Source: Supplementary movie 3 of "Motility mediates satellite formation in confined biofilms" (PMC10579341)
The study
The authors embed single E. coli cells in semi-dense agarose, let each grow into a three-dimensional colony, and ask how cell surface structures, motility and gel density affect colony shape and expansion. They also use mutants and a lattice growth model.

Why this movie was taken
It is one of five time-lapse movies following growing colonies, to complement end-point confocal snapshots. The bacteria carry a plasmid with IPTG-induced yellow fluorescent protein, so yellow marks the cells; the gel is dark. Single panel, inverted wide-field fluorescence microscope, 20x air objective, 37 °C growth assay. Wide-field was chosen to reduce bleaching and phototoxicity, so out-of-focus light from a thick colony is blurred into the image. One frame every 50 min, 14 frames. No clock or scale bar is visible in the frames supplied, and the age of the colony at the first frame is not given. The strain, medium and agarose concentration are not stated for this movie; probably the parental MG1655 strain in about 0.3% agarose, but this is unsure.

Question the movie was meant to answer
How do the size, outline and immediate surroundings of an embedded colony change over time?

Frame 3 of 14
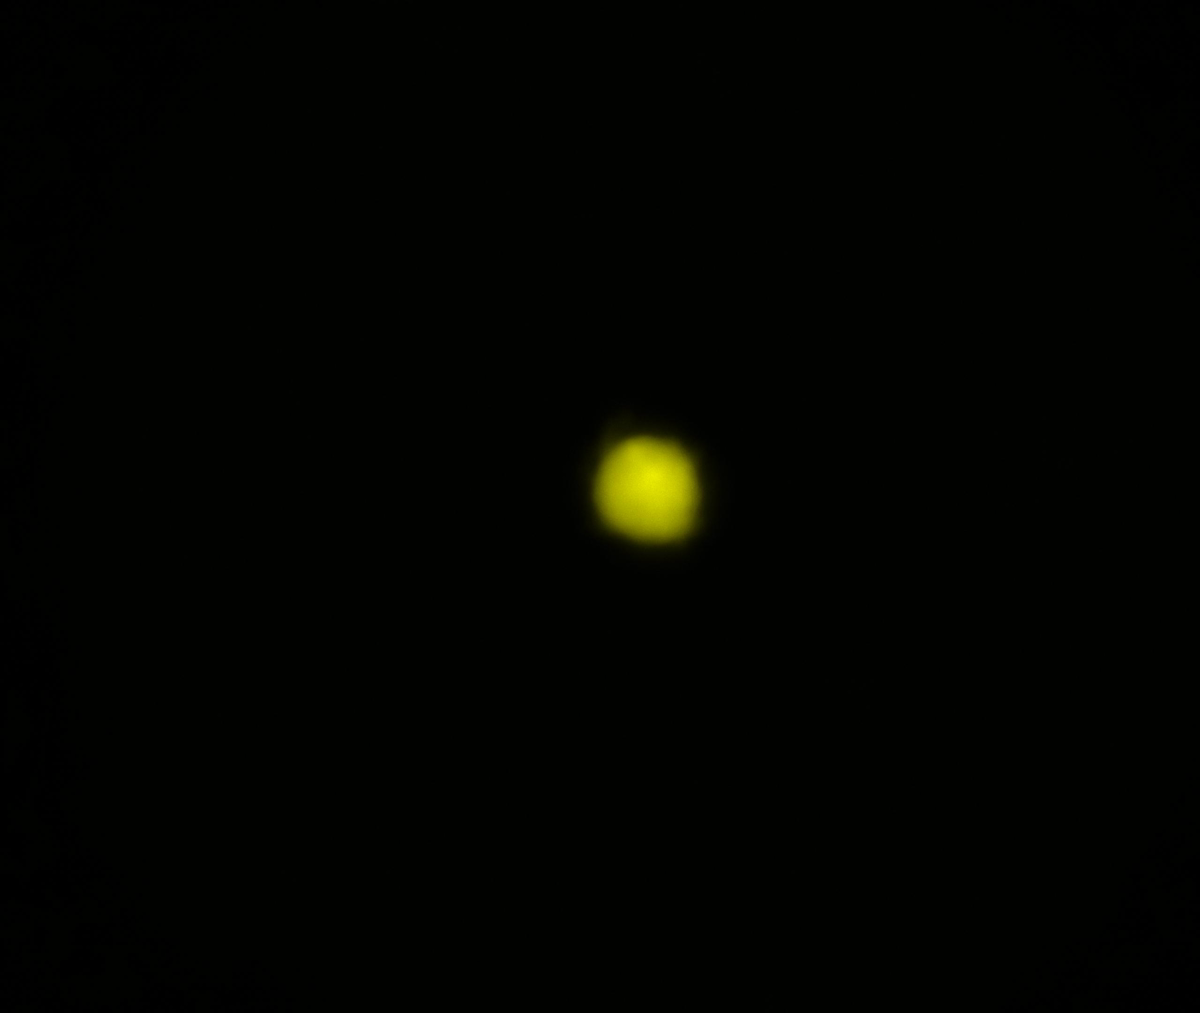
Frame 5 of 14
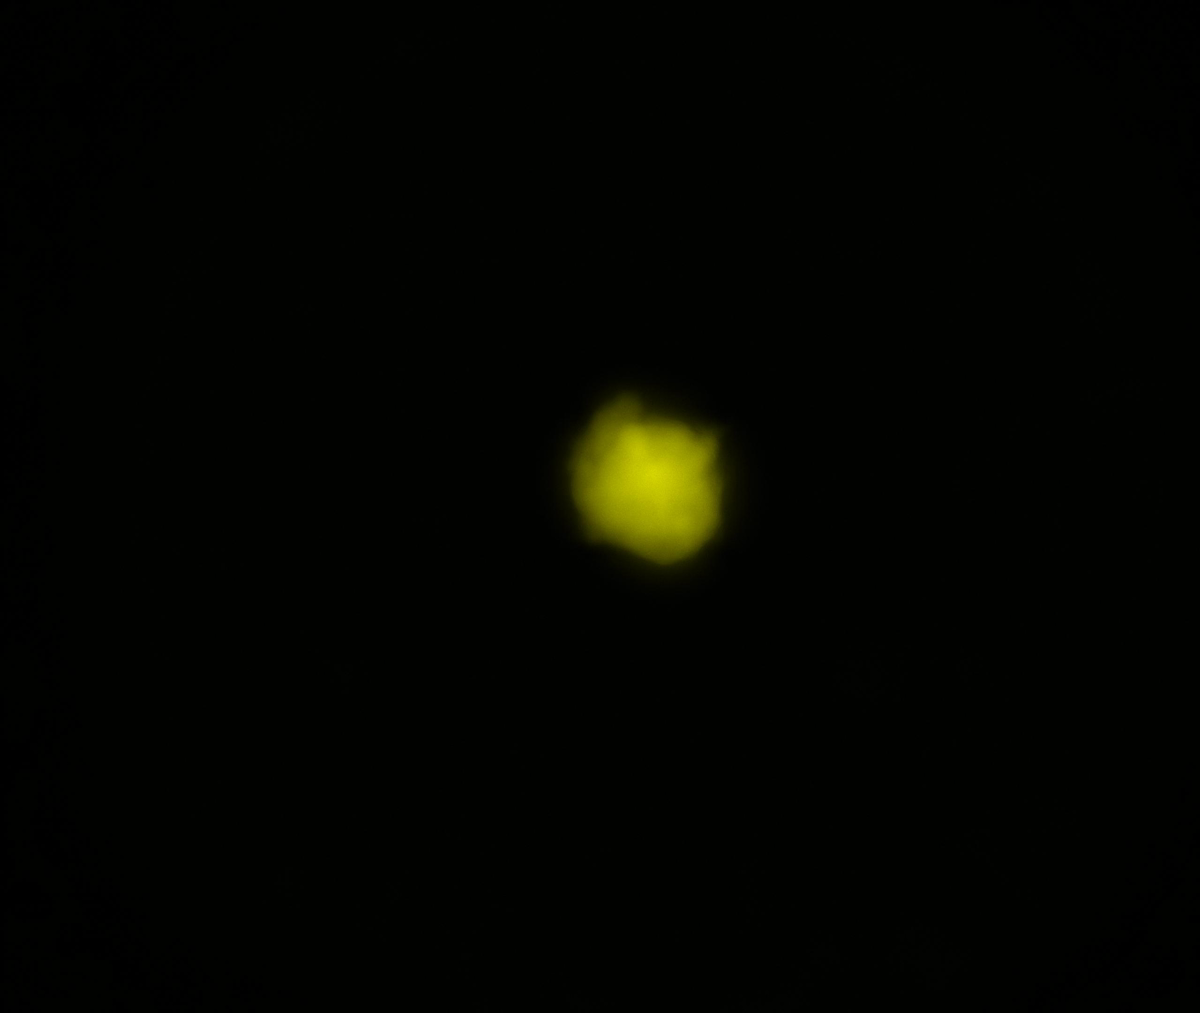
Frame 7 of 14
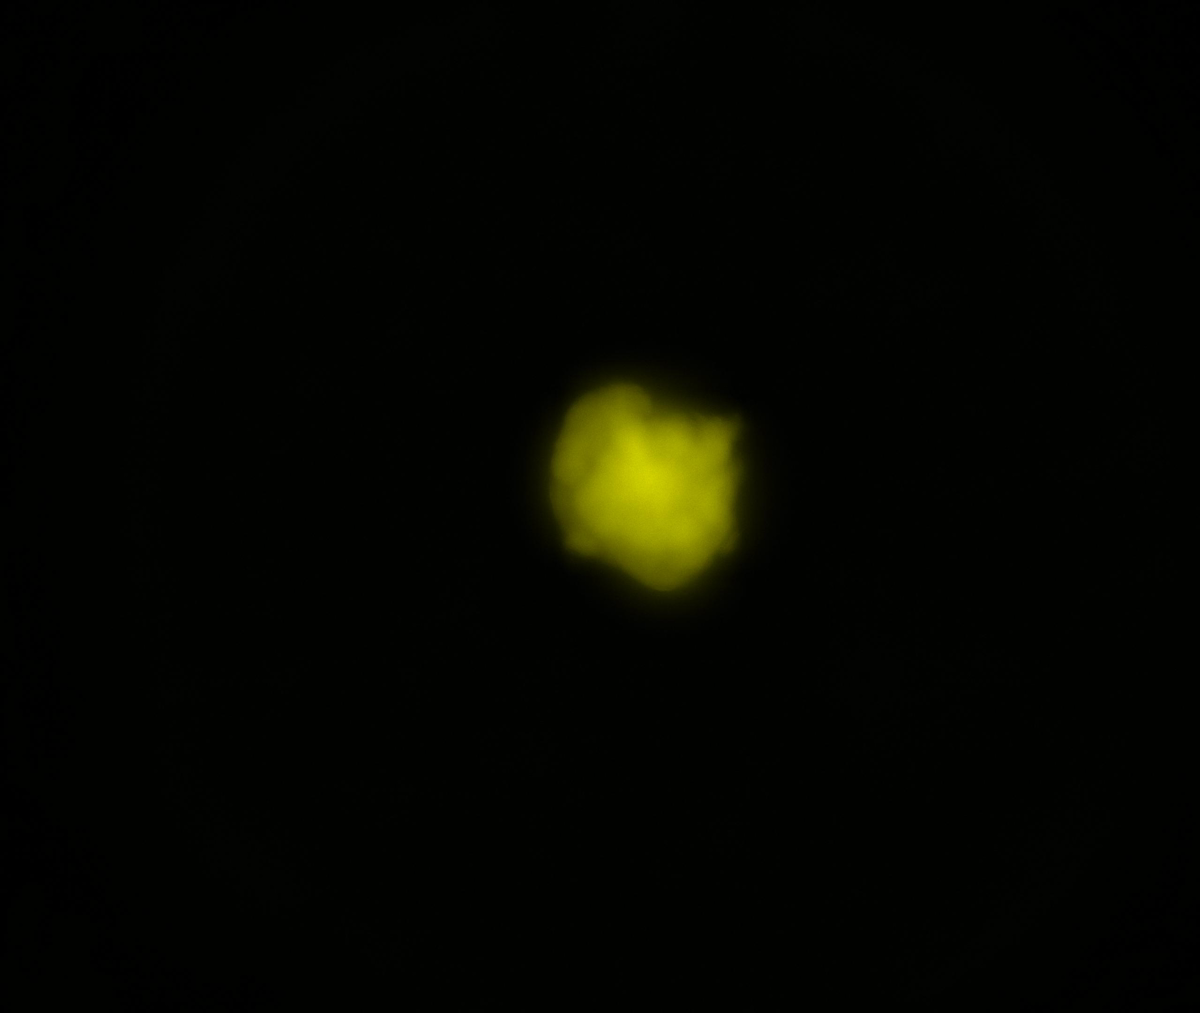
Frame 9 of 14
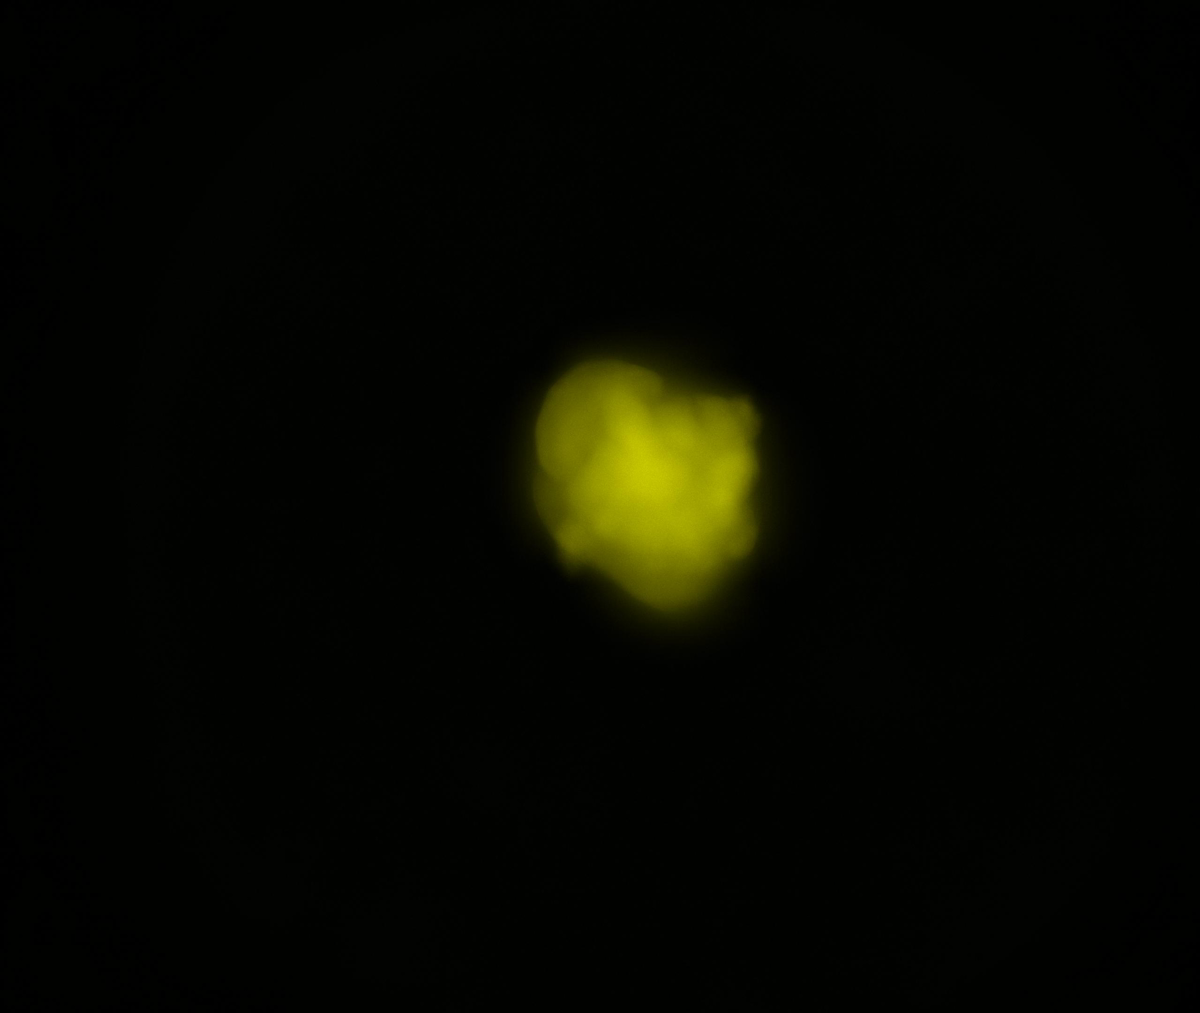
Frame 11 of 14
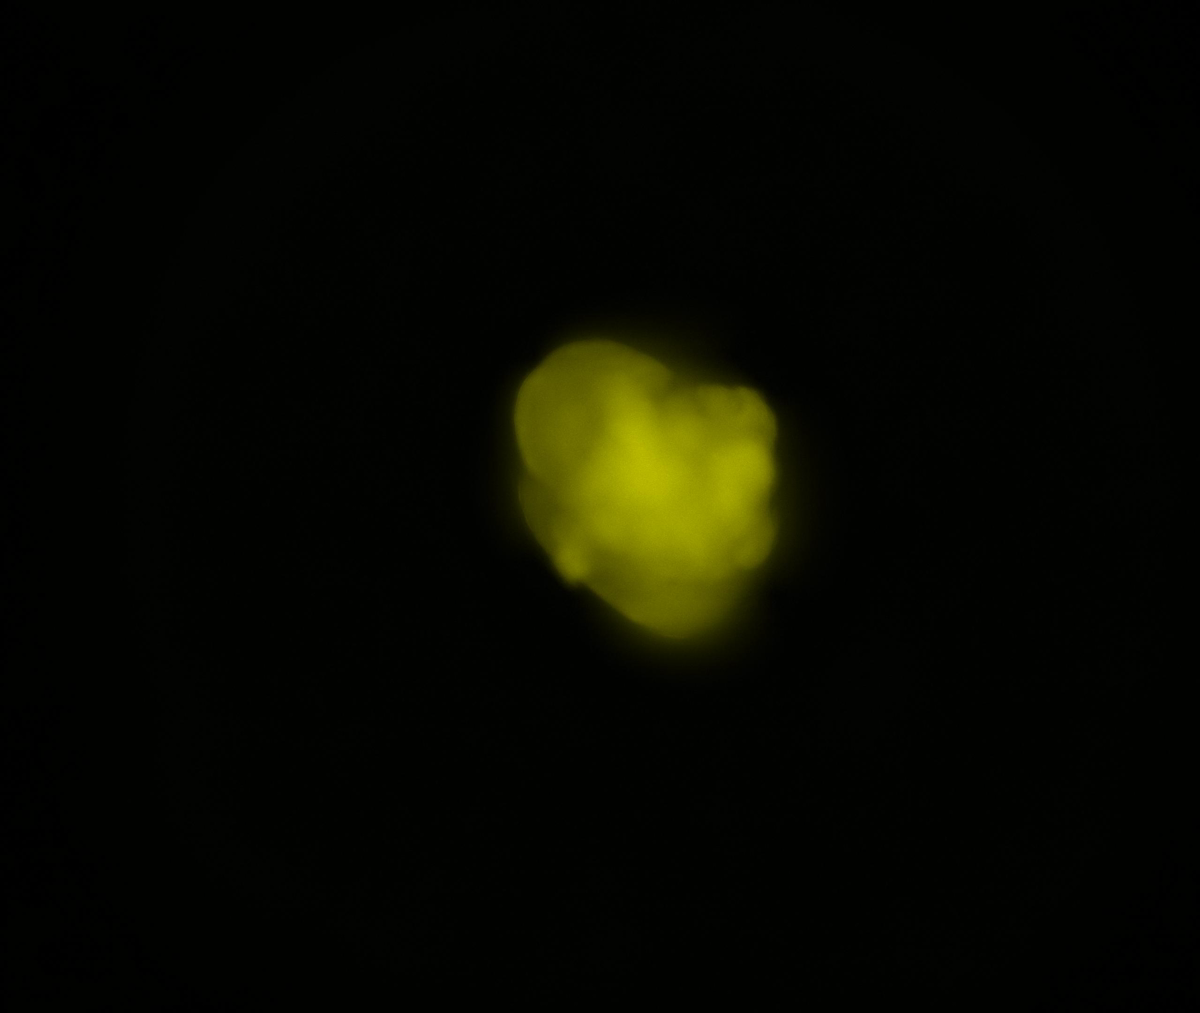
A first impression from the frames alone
Central YFP does not rise although the projected width roughly triples. Frames: peak YFP is highest early, then holds or falls while the colony becomes about three times wider; a weaker interior trough and a brighter rim appear late. Established: wide-field signal adds up along the light path, so a uniformly fluorescent growing ball should brighten at its centre. Inference: the fluorescent depth stops increasing, through flattening, a YFP-producing outer shell of fixed thickness around a dim interior, or light loss in dense cells. A shell would also explain the rim, since the light path grazes it there, but the persistent bright core does not fit a simple hollow shell. Bleaching and display scaling remain possible.

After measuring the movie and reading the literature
Colony glow stops brightening as it widens
As a bacterial colony growing inside a gel becomes about three times wider, its centre does not get brighter and late in the movie parts of its edge become brighter than the zone just inside; loss of light in dense cells and a protein-rich surface layer are the likely but untested reasons.

Limits first. Raw data, depth stacks, sections and oxygen readings are not available, so the cause is untested. The plateau rests on one colony.

What is seen. In movie 3 the smoothed peak falls from 226 to 184 grey levels between frames 3 and 14, while the colony widens 3.6-fold at half maximum, or 3.0-fold at a fixed threshold. Nothing saturates. Total signal grows as area^0.97-1.01; a transparent, evenly fluorescent ball would give 1.5 and a centre about 3.5 times brighter. From frame 11 a brighter edge appears on some lobes, on 22 of 72 rays at the end. The median rim remains 0.74 of the centre, so the core is still brightest. Edges sharpen at the same time, so focus may help reveal the rim.

Can grey levels be trusted? In movies 1, 2 and 4 the brightest pixel is near full range in nearly every frame, and movie 5 switches mapping twice. Movie 3's background drifts smoothly, which suggests but does not prove a stable scale. The plateau can therefore be tested in 0 of 4 other movies. Within-frame ratios are safer. A local late rim occurs in 5 of 5 movies, but a rim round the whole edge and brighter than the centre in only 2 of 5, movies 2 and 4, with medians of 1.76 in movie 4 and 3.5-4.4 in movie 2.

What may cause it. In my ray model, loss lengths of about 40 um stop the centre brightening, and the authors quote about 100 um confocal penetration. The fit is imperfect: that model predicts a rim about as bright as the centre, which movie 3 does not show. Flattening matches that ratio better (0.68) but predicts no rim. Light loss in a uniform ball gave rims of at most 1.07, so movies 2 and 4 point to more YFP near the surface, unless refraction or scattering, which I left out, brightens edges. Oxygen-limited maturation is a known route: in E. coli channel biofilms GFP saturated as oxygen fell while biomass rose. Here it is inference.

The source paper, in the parts read, reports neither plateau nor rim. It supplies pieces of the explanation: penetration depth, a quiescent interior and oblate colonies in dense gel. It says the thin gel ensures a minimum of oxygen depletion, which movie 2's dark interior makes worth testing.

Overall: real for movie 3, probably ordinary. What is new is only the setting. Sections, or an oxygen-independent tag, would separate the causes.

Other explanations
1. Flattening as the main cause (about 15%). For: fixed half-height gives area^1.0 and a constant centre, rim/centre 0.68, close to the 0.74 seen; oblate colonies are reported at 0.35% agarose and above, and the agarose in this movie is unstated. Against: predicts no rim; half-height would stay near 32 um while width grew 3.6x. Untestable without a depth stack.
2. Fluorescent shell with a dark core (about 5% for movie 3). For: constant centre; fits movie 2. Against: a 15 um shell predicts rim/trough 2.4-3.4, movie 3 has 1.04.
3. Display, lamp or exposure drift, bleaching (about 18% as main cause of the plateau). For: movie 5, background 1.9, 0, then 2.4 with interior x1.30 then x0.85. Against: movie 3 background drifts smoothly and linear scaling cannot make a rim. But total against area across frames does depend on scaling, so this exponent does not exclude drift; similar exponents in rescaled movies 1, 4 and 5 (0.96-1.05) are therefore not independent support.
4. Plasmid loss or low YFP per cell in some lobes (about 5%). For: unequal lobes. Against: cannot be told from thickness; no second marker.

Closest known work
Nearest: PMC6037777 (opened, passages): E. coli biofilms in flow channels; GFP and mCherry saturate while biomass keeps rising, matched to measured oxygen loss, with GFP higher at the oxygenated edge. Same: signal plateaus as biomass grows, edge brighter. Different: channel biofilm with oxygen and optical density measured. Left as new here: only the setting, single gel-embedded colonies followed in time, with strong rims in 2 of 5; the cause is not shown here.
PMC10958774 (opened, passages): same lab, E. coli colonies in soft agar; linear radius attributed to outer-layer growth. No plateau or rim in the passages read.
PMC5733555 (opened, passages): simulated submerged E. coli colonies with a central no-growth zone and growing edge; no fluorescence.
PMC3871705 (opened, passages): theory of inducible GFP in oxygen-limited biofilms; stable GFP overestimates the active zone; modelled on Pseudomonas.
PMC10579341 (opened): source paper, see above.

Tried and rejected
Noise variance/mean as a test of display gain: about 0.018-0.020 from f3 on in movie 3, but it did not track the background jump in movie 4, so not used. Absolute intensity across movies: rejected because of unequal scaling. Signal/area exponents of movies 1, 4 and 5: rejected as support for the same reason; movie 2 gives 0.57-0.58. Saturation: rejected. Simple hollow shell for movie 3: rejected (predicts rim/trough 2.4-3.4, seen 1.04). Light loss alone for the rims of movies 2 and 4: rejected within my model, which neglects refraction and multiple scattering. Movie 2 ratios in clipped frames (up to 6.6) not used; its unclipped frames 13-14 are.

